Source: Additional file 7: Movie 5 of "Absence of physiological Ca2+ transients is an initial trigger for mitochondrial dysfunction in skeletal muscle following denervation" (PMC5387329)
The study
The authors cut the sciatic nerve in one hind limb of adult mice, isolate single flexor digitorum brevis (FDB) foot muscle fibres 24 h later, and image mitochondrial activity in the live fibres, testing what the loss of calcium transients does to it.

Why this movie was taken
It belongs to the electrical stimulation experiment. The fibre comes from the denervated leg of a transgenic mouse expressing mt-cpYFP (green), a sensor targeted to mitochondria; transient local brightenings, called mitoflashes, are read as ROS-related metabolic activity, though pH may contribute. The fibre received one field stimulation (350 ms of 0.5 ms pulses at 40 Hz), and this recording starts about 10 s after it ended. Confocal x-y series, single panel, 100 frames at 1 frame per s, room temperature. No scale bar or clock is shown. The main text loosely cites Movies 4 and 5 as sham and denervated, but caption and file name both say denervated, after stimulation.

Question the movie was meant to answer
What mitoflash activity, if any, does a denervated fibre show shortly after a brief electrical stimulation, and where in the fibre?

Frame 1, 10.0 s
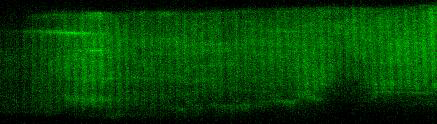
This is a single living FDB muscle fibre whose motor nerve was cut a day before isolation. Normally each nerve impulse triggers calcium release from the sarcoplasmic reticulum next to the mitochondria, and mitochondrial calcium uptake helps match ATP production to contraction. Denervation removes those nerve-driven transients. Field stimulation bypasses the missing nerve by exciting the membrane directly, so the experiment asks how mitochondria behave after calcium release has been briefly restored. Calcium itself is not imaged.

The fibre's mitochondria carry mt-cpYFP throughout the matrix, and their signal forms fine cross-bands at regular intervals, as expected for mitochondria held in register with the sarcomeres, in skeletal muscle mostly on both sides of the Z-lines (PMC2946926). The ordered banding suggests that this lattice survives one day of denervation and the stimulus. The dim indentation at one edge is probably a nucleus or fibre surface leaving the focal plane.

Mitochondria near the fibre end, and again toward the opposite end of the imaged segment, are about a quarter brighter than those between them. Near the fibre end a thin axial row stands well above even these neighbours, with a shorter, weaker one deeper inside. What appears to be the same fibre, recorded before stimulation, already has the long row at this place, so it is an anatomical row; its end region fired two large flashes there. Whether the raised signal now is a flash remnant, a response to the stimulus or a matter of focus cannot be told from one frame.

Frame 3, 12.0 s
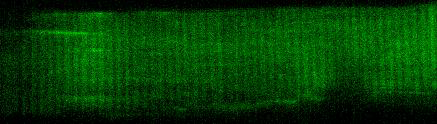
The mitochondria dim slightly along the whole fibre over these two seconds, about 12 s after the stimulus: the mean mt-cpYFP signal falls by roughly 9%, while no local mitoflash starts. The bright axial row near one end keeps its position and its contrast with its neighbours, so it fades with them rather than on its own. The shorter row deeper inside and the faint strands along the lower edge also keep their contrast within the noise. A shared fade does not single out the axial row as a decaying flash. It could be bleaching, a focus change, or matrix pH or redox state settling after the contraction; the sensor alone cannot say which.

The fibre's edges and cross-bands stay in place, so it is not visibly contracting. This fits a fibre that has relaxed after the brief train, its cytosolic calcium probably back near rest. Any flash from here on would therefore be a delayed mitochondrial response, not movement of the fibre.

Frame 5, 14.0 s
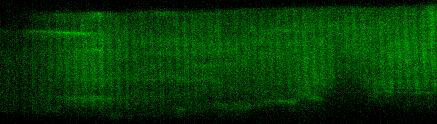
The mitochondria go on dimming together, now about 14 s after the stimulus, with the fibre's mt-cpYFP signal some 16% below its level at 10 s and falling a little faster at the fibre end than in the middle. No mitoflash starts. The long bright row near the fibre end softens in step with its neighbours, holding about one and a half times their signal, so its fading belongs to the whole end region. The shorter row deeper inside is slightly weaker, but the drop is close to the noise.

A very faint axial strand near the upper edge, towards the other end of the fibre, also holds a steady, small contrast. The recording made before stimulation shows a strand at the same place, so it is probably a standing row of mitochondria rather than a flash beginning.

The cross-banded lattice stays in position, so any response to the restored calcium release is not a fibre-wide rise in the sensor's signal here; if anything, the mitochondria are settling from a higher level.

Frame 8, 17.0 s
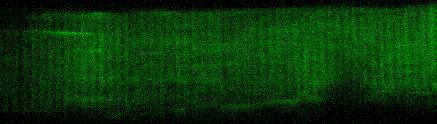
The mitochondria dim for a third interval without a mitoflash, now about 17 s after the stimulus. The fibre's mt-cpYFP signal has lost more than a fifth since 10 s, most steeply near the fibre end, where it is approaching the level of the middle. The long axial row there stays in the same place and loses signal together with its flanks, so its contrast with them is almost unchanged. That pattern fits a standing row inside a region that is fading; a flash confined to the row would have lost contrast first.

The shorter row deeper inside holds a weak, noisy contrast, as does the faint strand near the upper edge, which has not brightened and so is no flash beginning. The strands along the lower edge only flicker.

The smooth fade, with cross-bands in place, could be sensor bleaching, slow focus change, or matrix pH or redox state relaxing after the contraction. The extra loss at the fibre end makes uniform bleaching alone an incomplete explanation.

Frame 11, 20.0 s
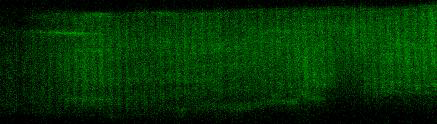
The mitochondria keep dimming about 20 s after the stimulus, and no local mitoflash starts or ends. The fibre's mt-cpYFP signal is now about 27% below its level at 10 s. The fibre end has lost its early prominence and matches the middle. Before stimulation, the mitochondria of this end carried two large flashes and stayed raised afterwards, so one possibility is that they are now returning from a raised state. The opposite end, which did not flash then, is also losing signal faster than the middle, which points instead to focus or a fibre-wide process.

The long axial row still outshines its neighbours by about half, because row and neighbours fall together. The shorter row deeper inside is clearer at 18 s and weaker at 20 s, a swing close to the noise, so small focus changes or noise explain it better than the tail of a flash. The faint strand near the upper edge remains a dim standing row without a sustained rise.

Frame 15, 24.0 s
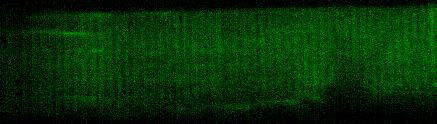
The mitochondria approach a lower level more slowly, about 24 s after the stimulus, with no mitoflash starting. The fibre's mt-cpYFP signal has fallen by about a third since 10 s. The fall slows smoothly, with a time constant near ten seconds, and is steepest at the fibre end. It lacks the abrupt steps with which this fibre's flashes began and ended before stimulation.

The shorter row deeper inside comes and goes at the same place: it is visible at 22 s, weaker at 23 s and distinct again at 24 s. A flash typically peaks within about 3 s and lasts several seconds (PMC4589561), so this flicker fits a real but dim row near the noise level.

The long axial row near the fibre end has lost nearly half of its excess signal, but still keeps its contrast because its neighbours have dimmed too. That supports a standing row within a fading region. The unchanged position of the cross-bands gives no sign of contraction.

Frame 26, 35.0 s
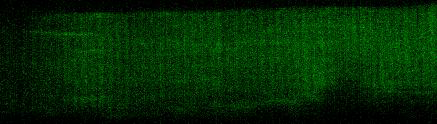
The mitochondria show no mitoflash about 35 s after the stimulus, and their shared fade is levelling off. The fibre's mt-cpYFP signal loses another 9% over these eleven seconds, to about 60% of its level at 10 s. The shorter row deeper inside did not build after 24 s, so its return was not the start of a flash.

The long axial row near the fibre end now fades more than its neighbours: after keeping its contrast to 29 s it is thin and weak at 35 s, close to its modest prominence before stimulation. The row may have carried some extra signal that has decayed, or it may simply have slipped partly out of focus. A long flash ending in this row cannot be excluded, although its onset was never recorded.

The fibre end has dropped below the middle, as it was in the quiet period before stimulation. The lattice keeps its position but its banding is losing contrast, which bleaching would not cause, so slow focus drift probably contributes.

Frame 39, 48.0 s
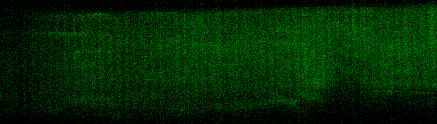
The mitochondria give no clear mitoflash up to 48 s after the stimulus, and the fibre settles onto a dim plateau: the mt-cpYFP signal falls only about 6% more in these thirteen seconds. The fibre end continues to lose a little more than the middle and reaches the same brightness relative to it that this fibre had at rest before stimulation. The end region therefore returns to its resting pattern, whether through relaxing matrix chemistry or a change of focus.

The long axial row near the fibre end stops fading, wavering between thin and distinct with about a quarter more signal than its flanks, much as before stimulation. This is what a standing row would do. The shorter row deeper inside remains a weak trace.

At 48 s the end of the lower-edge strand, beside the indentation, stands out as a short segment, and a stretch under the upper edge near the axial row is also clearer. Both lie on rows already visible at the fibre margin, and neither change exceeds their ordinary flicker.

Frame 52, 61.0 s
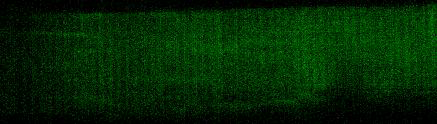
The mitochondria stay on their plateau to 61 s after the stimulus: the fibre's mt-cpYFP signal changes by only about 2%, and no mitoflash appears. Before stimulation, a flash in this fibre filled dozens of neighbouring sarcomeres and more than doubled their signal within a few seconds; nothing of that kind occurs here, so the end that fired then is quiet now.

Neither candidate from 48 s grew. The segment beside the indentation and the stretch under the upper edge waver about a steady level, as standing mitochondrial rows near the noise would. The long axial row near the fibre end persists at its low, steady prominence.

A faint axial strand in the lower half of the fibre, midway along it, is traceable at 57 and 61 s. It is present at about the same contrast from the start of the recording, so it is a dim standing row rather than a weak flash. A tiny brightening near the opposite end at 59 s is too brief and weak to count.

The cross-bands stay in register, without contraction.

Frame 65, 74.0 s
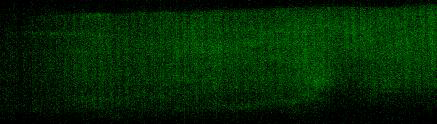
The mitochondria remain quiet to 74 s after the stimulus, with no mitoflash and only a slight upturn of about 2% in the fibre's mt-cpYFP signal. The long early fade is over, and continued illumination no longer lowers the signal.

The long axial row near the fibre end wavers around the same low prominence, as a standing row would. The lower-edge strand is weaker at 65 to 68 s and distinct again at 70 s, then weak at 74 s; these swings only slightly exceed its usual frame-to-frame flicker and show neither the quick rise nor the several-second decay of a flash. The faint strand midway along the lower half keeps its steady, low contrast. The mitochondria bordering the indentation do not rise above their usual level at 74 s.

The indentation keeps its shape within the noise and the cross-bands keep their positions, so the fibre is neither contracting nor visibly sliding. Their contrast is lower than at the start, which fits a slow change of focal plane.

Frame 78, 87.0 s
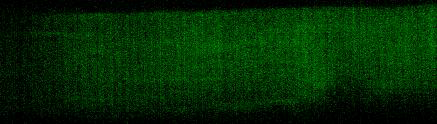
The mitochondria show no local mitoflash to 87 s after the stimulus, but the whole fibre has begun to brighten: its mt-cpYFP signal climbs smoothly by about 8% in these thirteen seconds, clearest along the middle. A rise rules out bleaching as the only slow influence. It could be a gradual shift of matrix pH or redox state, or the fibre drifting in focus; it is too slow and widespread for a mitoflash.

The patch bordering the indentation did not build. The lower-edge strand wavers, and the long axial row near the fibre end is at its faintest against its brightening neighbours, so neither takes part in a local event. The tiny brightening in mid-fibre at 83 s is too small and brief to count.

The cross-bands stay in register without regaining contrast. Since this fibre fired two large fibre-end flashes in its recording before stimulation, its quiet here is a real change from that record. Whether the stimulus caused it, or flashes simply come in irregular clusters, one fibre cannot show.

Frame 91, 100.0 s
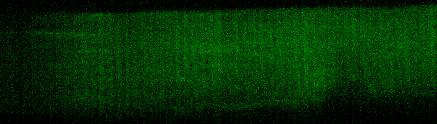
The mitochondria continue their slow, fibre-wide brightening, the mt-cpYFP signal rising about another 9% by 100 s after the stimulus, while no local mitoflash starts, spreads or decays. The rise is shared by neighbouring rows and cross-bands alike, so it does not mark a flashing unit; a slow matrix change and a focus change remain equally possible.

One short axial row midway along the fibre, in its lower half, looks brighter at 96 s, but not at 94 s or by 98 s. A dim row lies at this place throughout the recording so far, and the change is within about twice its flicker, so noise is likelier than a brief flash. The long axial row near the fibre end is still there, and the lower-edge strand only wavers.

The quiet fits a model in which restored calcium transients, through mitochondrial uptake, suppress flashing. A review from other work reports that the same stimulus reduced flash area and amplitude in denervated fibres within a minute, and that blocking the mitochondrial calcium uniporter removed this effect (PMC7642813). Calcium is not imaged here, so that mechanism is not shown.

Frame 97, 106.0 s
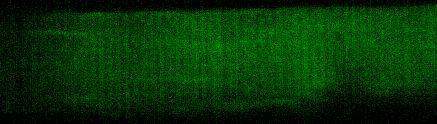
The mitochondria brighten faster as a whole, the fibre's mt-cpYFP signal gaining about 11% in these six seconds, still without a flash that spreads through a region. The rise is similar from the fibre end through the middle and weaker toward the opposite end of the imaged segment. It could be a slow matrix pH or redox change, or the focal plane tilting through the fibre.

The long axial row near the fibre end becomes clearer from 103 s and is strongest at 106 s, a third above its flanks; it dips only slightly at 105 s. A row along the upper edge close by sharpens over the same seconds. This is the nearest thing to a local rise late in the recording, but it stays below the row's early level and two separate rows change together, so focus is a likelier cause than a small flash.

The short segment of the lower-edge strand beside the indentation shows no clear rise. A small mid-fibre patch looks brighter at 106 s, on a row that often flickers this much. The cross-bands do not move, so there is no contraction.

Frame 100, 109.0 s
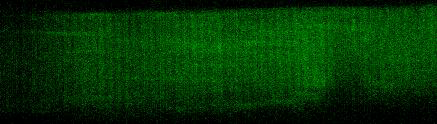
The mitochondria end the recording without a clear local mitoflash, but with the fibre as a whole about a third brighter than at its dimmest, around a minute after the stimulus. The final three seconds add only about 2%. The late rise and the early fade together make a slow dip and recovery in mt-cpYFP signal, a much slower course than any single flash.

The long axial row near the fibre end falls back from 107 to 108 s and is still visible at 109 s, again near its ordinary prominence, so its recent strengthening was short and weak. The mid-fibre patch wavers without a sustained rise. The lower-edge strand and the indentation beside it keep their form within the noise, and a short piece of one cross-band near the upper edge, seen at 108 and 109 s, barely exceeds it.

This frame completes the 100, so the record runs from about 10 to 109 s after stimulation. In that window the denervated fibre keeps its mitochondrial lattice and fires no large flash, in contrast to the two that preceded stimulation. Suppression by restored calcium transients would fit; chance quiet in one fibre would fit too.

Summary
In muscle, nerve-driven calcium release normally helps match mitochondrial ATP production to contraction. Denervation removes this drive, and field stimulation briefly restores it by exciting the fibre membrane directly. The times run from about 10 to 109 s after stimulation.

The mt-cpYFP-labelled mitochondria keep their cross-banded lattice in register with the sarcomeres, without axial movement, though the bands lose about a third of their contrast. No large local mitoflash rises and decays. The main change is slow and fibre-wide: the signal falls by about 40% from 10 to 48 s, with a time constant near 10 s, stays low until about 74 s, then climbs by about a third to 109 s. The early fall is steepest at the two ends of the imaged segment. Bleaching cannot explain the rise, and focus drift probably contributes to both phases; matrix pH or redox change remains possible.

The bright axial row near the fibre end is a standing structure, because what appears to be the same fibre shows it before stimulation. It was more prominent until 29 s than before stimulation or later, so a small flash begun before the recording could have added to it. The other brightenings were weak, brief or within the flicker of standing rows, including those at 96 and 103 to 107 s.

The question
The movie largely answers it: from about 10 to 109 s after stimulation this denervated fibre shows no large mitoflash anywhere in the imaged plane. The companion recording before stimulation (Movie 4) matches this fibre in its indentation, axial rows and lower-edge strand. There the mitochondria of the fibre end fired two abrupt flashes across dozens of sarcomeres, each about a dozen frames long; the first raised the signal to roughly three times its baseline. Nothing comparable occurs afterwards in that end or elsewhere. At 10 s the same end is still bright relative to the middle and returns by 48 s to its resting pattern.

Limits remain. Flashes covering several sarcomeres would have been seen, but a single thin row brightening by 30 to 50% would be lost in the noise, and 0.31 is an average flash amplitude in another muscle study (PMC4589561). The quiet fits reported suppression of flashes in denervated fibres by the same stimulus, which required mitochondrial calcium uptake (PMC7642813), but one fibre without an unstimulated time control cannot prove that the stimulus caused it.

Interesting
1. Some mitochondria form axial rows crossing many sarcomeres, near the fibre end and along the lower edge, and they persist before and after stimulation. They may be connected columns that share membrane potential; in other FDB fibres, large flashes involve thick longitudinal columns (PMC2946926). I am confident the rows exist, unsure of connectivity. Photoactivating a matrix marker and electron microscopy would test it.

2. The fibre end that flashed before stimulation is the one that starts brightest relative to its resting pattern and settles within about 40 s. It could be mitochondria relaxing from a raised matrix pH or redox state. The opposite end also starts bright without having flashed, so tilt or focus is a serious alternative. Confidence is low. Z-stacks with a pH-matched control sensor and a membrane-potential dye would help.

3. The whole fibre brightens slowly after about 74 s while its banding stays soft. This could be delayed metabolic recovery after the contraction, or focal drift. I am confident of the rise, not its cause. Focus-locked imaging of stimulated and unstimulated fibres with a matrix reference dye would distinguish these.

